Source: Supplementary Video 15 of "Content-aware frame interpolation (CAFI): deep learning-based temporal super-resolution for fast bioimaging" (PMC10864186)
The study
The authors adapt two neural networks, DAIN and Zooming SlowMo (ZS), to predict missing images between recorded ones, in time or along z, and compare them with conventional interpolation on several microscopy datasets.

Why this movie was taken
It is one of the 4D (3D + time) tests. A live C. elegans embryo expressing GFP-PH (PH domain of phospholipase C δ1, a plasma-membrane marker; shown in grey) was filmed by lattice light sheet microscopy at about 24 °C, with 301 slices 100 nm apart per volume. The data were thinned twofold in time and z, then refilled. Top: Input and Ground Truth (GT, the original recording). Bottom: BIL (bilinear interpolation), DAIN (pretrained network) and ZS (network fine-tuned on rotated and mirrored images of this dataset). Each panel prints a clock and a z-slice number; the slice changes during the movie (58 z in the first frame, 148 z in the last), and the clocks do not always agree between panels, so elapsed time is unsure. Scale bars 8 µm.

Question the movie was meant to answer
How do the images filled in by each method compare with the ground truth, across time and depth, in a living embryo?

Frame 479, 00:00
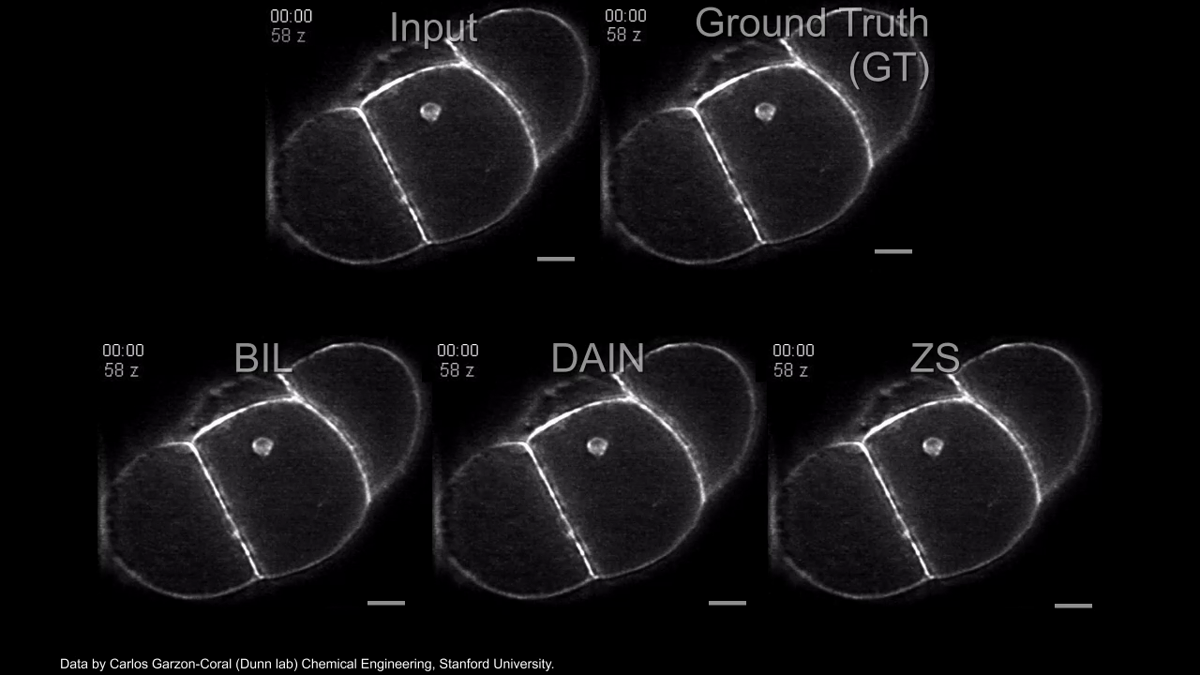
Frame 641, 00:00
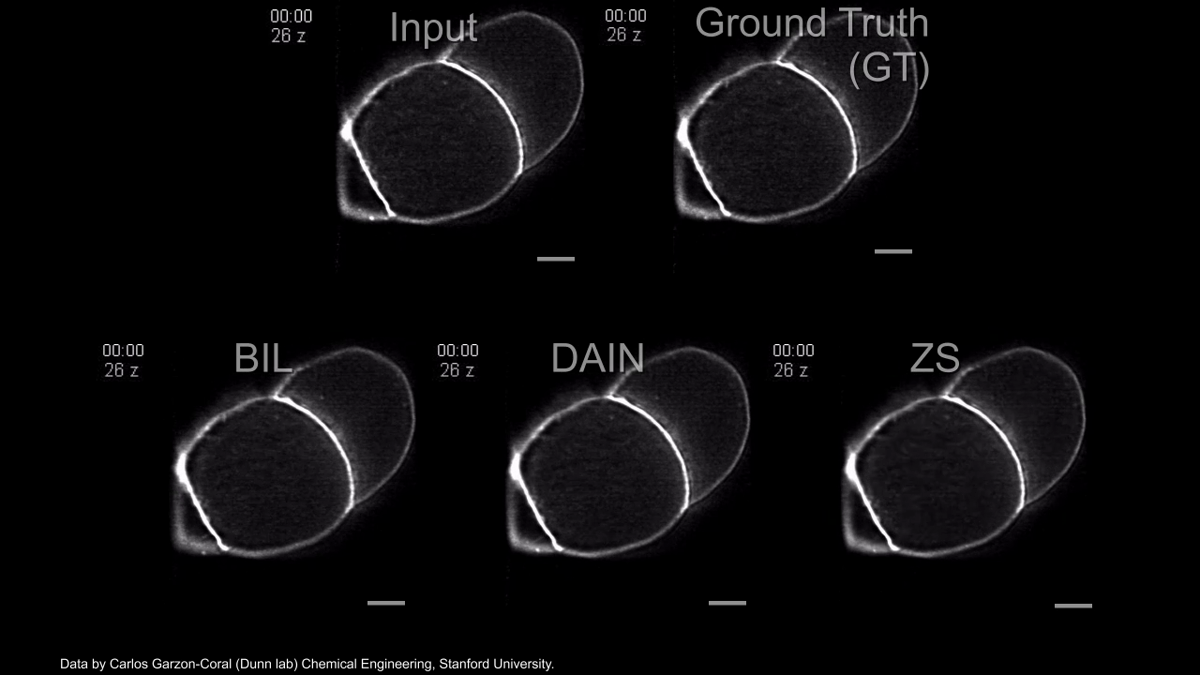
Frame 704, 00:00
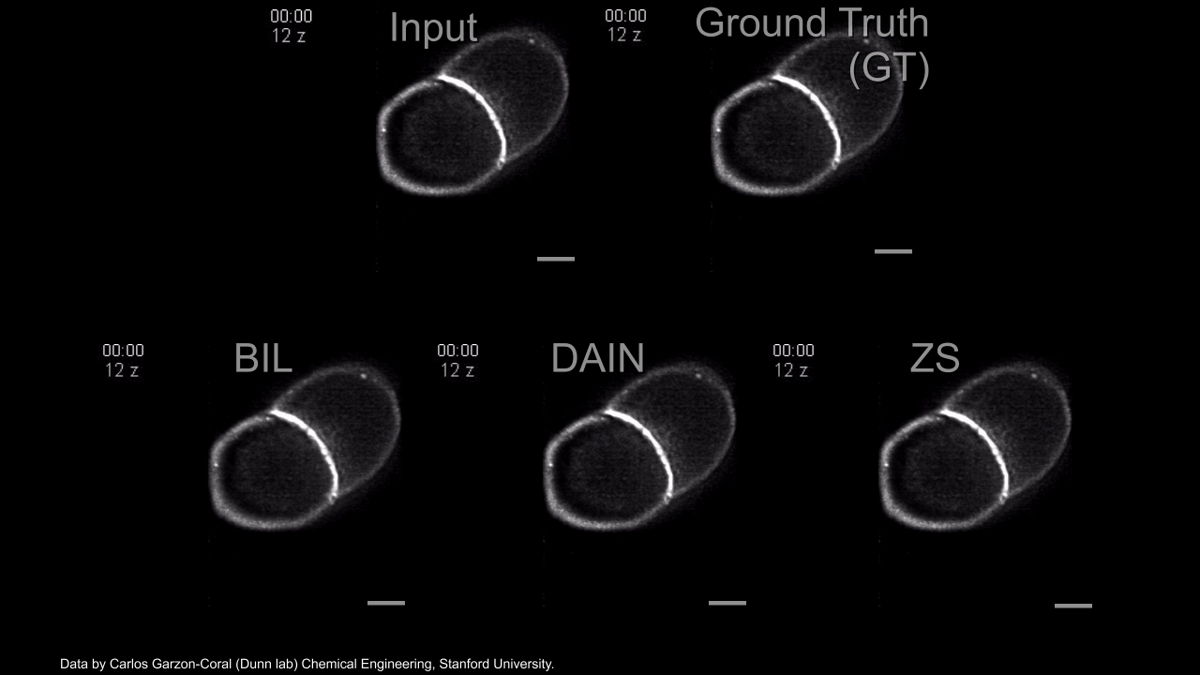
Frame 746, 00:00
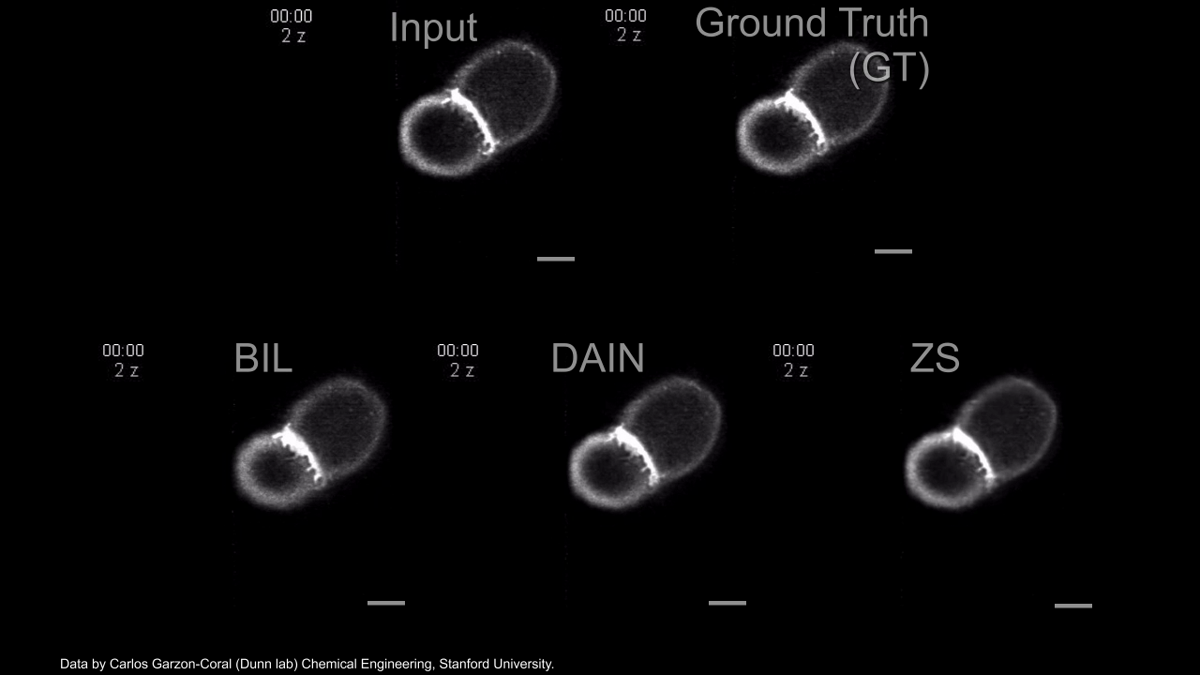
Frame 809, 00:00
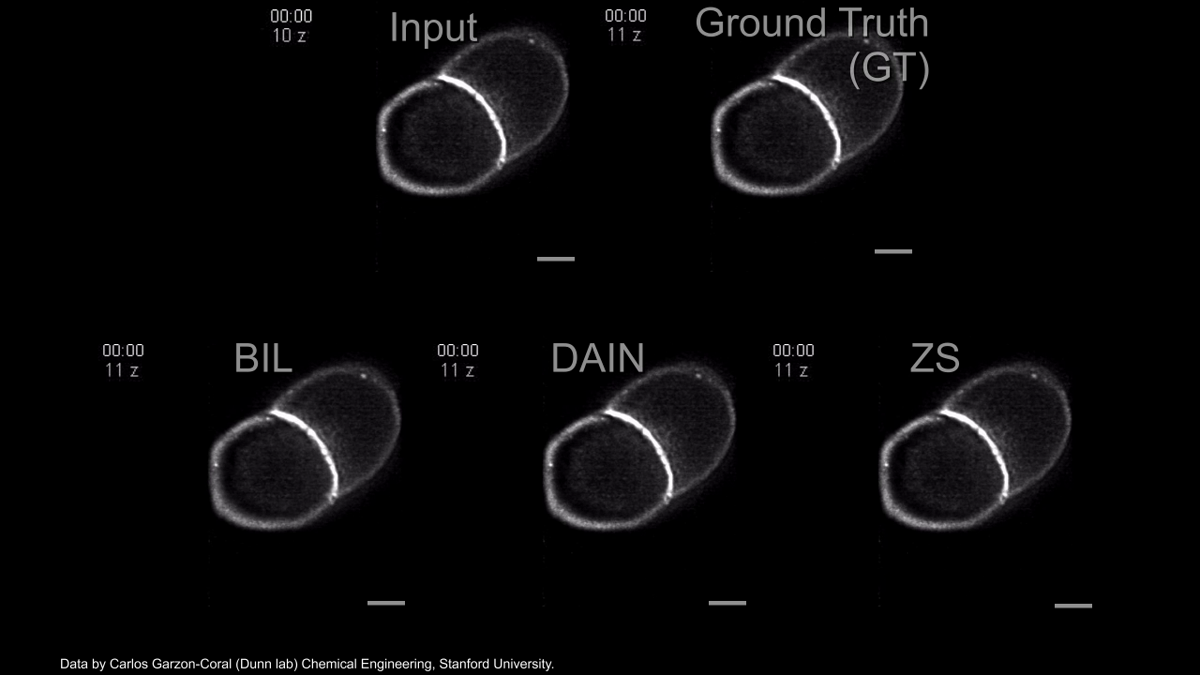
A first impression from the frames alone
More round GFP-PH-lined bodies than the two polar bodies can explain. Seen: a hollow sphere in ABp (clear ring at about 48-56 z, grainy disc at 61 z), a second of similar size in ABa (haze near 70 z, ring at 74-81 z, gone by 86 z), a smaller ring on P2's side of the ABp contact (18-23 z), and a small body outside ABa (about 103-118 z). Known: the first polar body normally stays beneath the eggshell and AB descendants engulf only the second. The outer body and one AB body could be those two, leaving two unexplained. Also known: PI(4,5)P2 is normally lost from phagosomes soon after they seal and is scarce on endosomes. Inference: a persistent GFP-PH ring is therefore more easily a piece of another cell's plasma membrane (polar body, midbody remnant, shed fragment) than an ordinary large vesicle. Having such bodies in ABa, ABp and P2 at once would mean cells exchange or engulf membrane fragments more often than the polar-body account predicts.

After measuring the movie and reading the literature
Round membrane-lined bodies in four-cell worm embryo
In the one worm embryo shown, three membrane-marked bodies lie free inside three of the four cells, a fourth sits at a cell contact and a fifth lies outside; known clean-up of polar bodies and division leftovers could account for most, but no marker identifies any of them.

What could not be tested comes first. There is one embryo, one full volume, no DNA, midbody or endosome marker and no history, so the origin of every body is untested.

The bodies themselves are real. In a live four-cell embryo with its plasma membrane marked by GFP-PH, a closed round body lies free inside each of the two cells read as ABp and ABa (2 of 2). Each ring is 16-17 px across. A smaller ring sits on the P2 side of the ABp contact, and a dim body lies outside ABa. I also found a lumpy body in EMS. That makes five by eye; an automatic search found only the two AB bodies, and also listed smaller bright internal spots. Cell names are inferred from size and arrangement. A supplementary figure suggests the AB rings are about 2.2 µm wide, rather than 3.5 µm by the printed bar, but the depth of the ABp body fits the smaller scale less well.

The two AB bodies differ. ABp's is bright with dense content; ABa's is hollow, its centre like the cytoplasm. ABp's wall is brighter than most free surface but not all; ABa's lies within the free-surface range. Brightness therefore does not decide between captured membrane and a vacuole.

The first reader counted only polar bodies. Published work adds more. An AB blastomere engulfs the second polar body soon after the four-cell stage, and its membrane stays intact at first. Midbody remnants are engulfed too, with PIP2 reporter around them. The P0 remnant usually goes to EMS, but some control embryos have uptake by AB cells or in pieces. One AB body is thus probably the second polar body, and EMS's may be the P0 remnant.

Some facts speak against so tidy an account. The second polar body is reported as engulfed once. The AB midbody is taken up later than this stage, so a piece in an AB cell as well as in EMS needs split uptake of P0, the minority case. Another paper reports P0 always in EMS. I give about even odds that known debris explains all three enclosed bodies. P2's ring merges with the contact in three of four planes profiled and may be an infolding.

The searched text and the two supplementary figures viewed do not report the bodies; Fig. S22 was not viewed. What is left as new is one arrangement in one embryo. The wider claim, that early cells exchange fragments more often than expected, is not shown.

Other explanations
1. One AB ring (more likely ABa's) is a vacuole or endosome of the cell's own. For: lumen matches cytoplasm, wall irregular, brightness within the free-surface range, other internal GFP-PH spots present. Against: in the wild-type embryos of one study internal PI(4,5)P2 was barely detectable, and 0.5-3.8 µm PH-positive vesicles built up massively only when PDZD-8, TEX-2, OCRL-1 and UNC-26 were removed together (one-cell stage). About 25%.
2. Both polar bodies are inside AB cells and the outside body is other debris. For: equal diameters. Against: the first polar body usually stays outside (established knowledge) and a body does lie outside the presumed anterior cell. About 15%.
3. P2's ring is an infolding or bleb still joined to the contact. For: merged with the contact in 3 of 4 planes profiled; a similar ring at a later contact opens into a lobe over time. Against: rounded, closed free cap. About 55% for this body.
4. Imaging or interpolation artefact. Against: each ring spans more than ten planes, including recorded ones. Below 2%.
5. Centrosomes or nuclei. Against: one large body per AB cell, sharp wall, too small for a nucleus (inference). Below 3%.

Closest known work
Nearest: PMC7385141 (Fazeli 2020; opened): second polar body engulfed once by one cell; P0 midbody remnant taken by P1/EMS and in some controls by AB cells or in pieces. Same: several engulfed bodies in early blastomeres. Differs: markers and tracking; what I read has no embryo with a large membrane ring in each AB daughter and no P2-side ring. Only that arrangement, in 1 embryo, is left as new.
PMC5087666 (2016; opened): midbodies are released, phagocytosed and surrounded by PIP2 reporter. Differs: identified by NMY-2.
PMC11581207 (2024; opened): second polar body in a phagosome of one blastomere, membrane kept at first. Differs: one body, histone marked.
PMC6983721 (2020; opened): P0 and AB remnants inherited by EMS. Fits the EMS body (P0 by timing); speaks against a P0 piece in ABa or ABp.
PMC8523718 (2021; opened): large PH-positive vesicles in mutants. Same size range, other cause.
Fazeli 2018 (Cell Reports), cited by these, was not found and not opened.

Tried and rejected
Following a body through division: only plane 58 is shown later and the layout changes, so identity is lost. Printed scale bar: rejected, embryo would exceed 80 µm, though axial extent does not fully agree with the new scale. Neck on P2's ring: unresolved. First automatic fit of P2's ring locked onto the contact and was discarded. Automatic count: found 2 of 5 bodies, so not used as the count. Ring brightness as a test for captured membrane: inconclusive, ABa overlaps the free surface. Tubulin embryo as control: no membrane label.

